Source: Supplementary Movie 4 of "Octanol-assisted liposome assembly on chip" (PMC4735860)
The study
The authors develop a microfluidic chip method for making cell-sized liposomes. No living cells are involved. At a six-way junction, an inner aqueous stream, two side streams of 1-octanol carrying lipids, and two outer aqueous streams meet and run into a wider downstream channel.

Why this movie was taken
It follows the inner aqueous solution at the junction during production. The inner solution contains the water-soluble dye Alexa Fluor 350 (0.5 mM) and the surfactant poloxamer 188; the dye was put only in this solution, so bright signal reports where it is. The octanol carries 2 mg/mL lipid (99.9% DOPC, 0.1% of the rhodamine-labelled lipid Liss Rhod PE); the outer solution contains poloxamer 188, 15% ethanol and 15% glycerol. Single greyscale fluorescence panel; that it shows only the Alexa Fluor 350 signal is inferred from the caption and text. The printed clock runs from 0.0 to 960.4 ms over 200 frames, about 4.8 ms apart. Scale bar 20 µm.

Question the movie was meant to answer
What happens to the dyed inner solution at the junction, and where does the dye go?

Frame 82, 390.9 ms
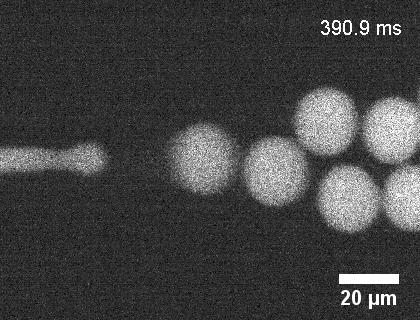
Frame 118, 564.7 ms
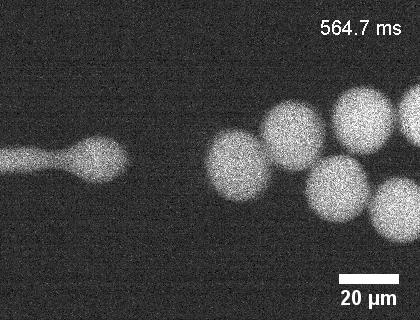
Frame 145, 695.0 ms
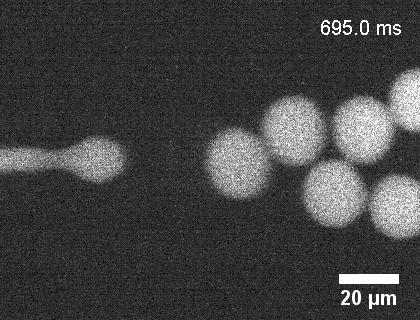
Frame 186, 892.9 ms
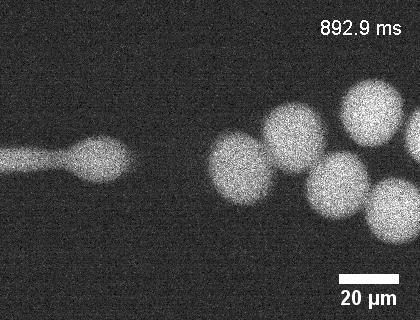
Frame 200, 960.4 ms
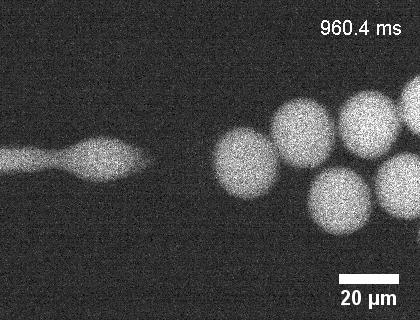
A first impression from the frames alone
Row buckling starts abruptly, then alternates out and in with shrinking swings. Seen: the first three droplets in the kymograph cross at nearly the same off-axis position. One then leaves far outward (about frames 43-60), the next far inward, and the following two swing less, until the row is nearly even around frames 100-135. A second large outward exit follows at about frames 137-154, with in, out and in exits behind it. The two onsets are roughly 95 frames (about 0.45 s) apart, or about seven droplets of that row. Inference: an evenly fed file may buckle once compression passes a threshold, and each displaced droplet may leave a gap that pushes its follower the opposite way. That would be a damped period-two relaxation of the packing rather than random jostling. The cutting rhythm does not visibly change, so the instability probably arises downstream. Two episodes cannot establish a recurrence time.

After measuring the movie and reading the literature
Crowded droplets follow a repeating seven-step path pattern
In one 0.96 s recording, droplets piling up behind a nozzle did not buckle suddenly and settle: their exit paths repeated every seven droplets, mirrored between two rows, and looked intermittent only because one row was watched; a second recording showed a similar but looser rhythm.

Limits first: no flow or channel width was varied and the downstream packing is out of view, so the cause is untested. The strict cycle is shown in one recording of 29 exits. In the only other testable recording a noisy, damped chain explains the data equally well.

The movie shows dyed droplets pinching off one at a time, meeting the crowd ahead and splitting into two rows, alternately up and down. The first reader watched mainly the upper row and saw three even exits, a sudden outward one, fading swings and a second burst. Those positions are real.

The reading changes once the lower row is included. It already swings during the supposed calm and goes quiet while the upper row swings. Measured away from the centre line, the exits repeat every seven droplets: 20 of 22 lie within 8 px of the mirrored exit seven earlier, and 15 of 15 within 8 px of the exit fourteen earlier, against a spread of 15 px. Folding at seven explains 96% of the variance; the best of 5000 shuffles reached 72%. The swing size does not decay (15.2, 14.7, 15.3 px by thirds). Onset and damping are a beat: a wave of 3.5 droplets read at every second droplet. The film is not looped.

The guess that the effect arises after the cut is supported, not proven. Pinch-off timing, jet position and jet dye carry no trace of the pattern, and the sideways modulation grows from 1.2 px at x=226 to 20 px near the edge. Against it, outline area and crossing time do follow the pattern, but both were measured while droplets touch; droplet volume before contact could not be measured. Droplets slow until each has about one diameter of room along its row (62-70 px against 64), where the swings grow. That crowding in the widening channel causes the fold is inference.

Movie 1, at 26.9 Hz, shows the same alternation and a period of 3.6 droplets, but only 10 of 18 exits match at lag seven and 5 of 11 at fourteen.

The passages and figures examined (Figs 1, 2, 3, 5 and the supplement) do not report row order. Ordered bubble crystals and oscillations between packings are known. What is left as new is the row-mirrored seven-droplet cycle, a new case of a known kind; closer work on droplet crystals in tapered channels is recalled but was not retrieved.

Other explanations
1. First reader's threshold buckling with abrupt onset and single-row damped relaxation: 3%. For: upper-row lag-1 r=-0.76. Against: lower row already swinging at frame 1; rms constant (15.2, 14.7, 15.3 px); independent damped rows never reached the observed correlations in 5000 runs at each of three dampings.

2. Weakly damped two-row mode continually kicked by noise: 5% for the main movie, about 50% for Movie 1. For: fitted damping modulus 0.93 in both movies; Movie 1 is compatible. Against: main-movie lag-14 r=0.98 reached in 0 of 4000 runs.

3. Junction-driven by birth size, time or aim: 6%. For: outline area correlates with exit (r=-0.53), and crossing time at x=240 has a 2/7 modulation (R2 0.63) and correlates with exit through the next interval (r=-0.69). All were measured in contact, where outlines and speeds depend on neighbours. Also the sideways pattern is already present at x=226 (R2 0.77, 28 droplets), close to birth. Against: timing, jet position and jet dye before contact show none. Final droplet volume before contact was not measurable.

4. Random jostling: <1% (shuffles; Movie 1 shuffle p 0-0.006).

5. Camera-rate beat: 1%. Alias frequencies 0.236 and 0.297 differ from 0.214 and 0.222, and the displacements are spatial.

6. Looped frames: <1%.

7. Regular downstream rearrangement driving the cycle: not separable from the best explanation; out of view.

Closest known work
Nearest opened: PMC8809540 (in part), simulations reproducing microfluidic bubble crystals with one to four rows set by bubble size, and an oscillator switching between one- and two-row order. Same: regular feeding gives ordered rows and can give repeating packing changes. Differs: there bubble size oscillates; here pre-contact timing and jet dye are steady, and a mirrored seven-droplet path cycle is seen. It cites Raven and Marmottant 2009 (rearrangement waves) and Vecchiolla 2018 (expansion channels), neither opened.
PMC8617920 (opened in part): bubble trains with enlargements; no counterpart in the passages read.
PMC4735860: source, opened.
PMC9803713: search opening only; rigid-particle clogs.
From memory, searched for and not found: Gai and colleagues 2016, periodic dislocations in a droplet crystal in a narrowing channel; Beatus and colleagues 2006, droplet-chain phonons.
Left as new: the seven-droplet, row-mirrored cycle in one recording.

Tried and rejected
Single-row reading (misses the lower row). Frequency 2/7 in raw position: the fit gives 3/14, which is 2/7 only in outward displacement. Threshold segmentation of Movie 1 merged droplets; replaced by circle detection, whose first one or two positions per droplet are unreliable. Junction modulation: none in timing, jet position or jet dye; timing did resolve slow drifts of 0.03-0.08 frame. Exact seven-droplet lock in Movie 1: not supported (10 of 18). Sustained cycle in Movie 1: not separable from a noisy damped chain. Claim that rows are squeezed below one diameter: withdrawn, as uncut droplets give 62-70 px against 64. Not possible here: records of many seconds, varied flow or width, pre-contact droplet volume. All ten searches used, mostly off-topic.

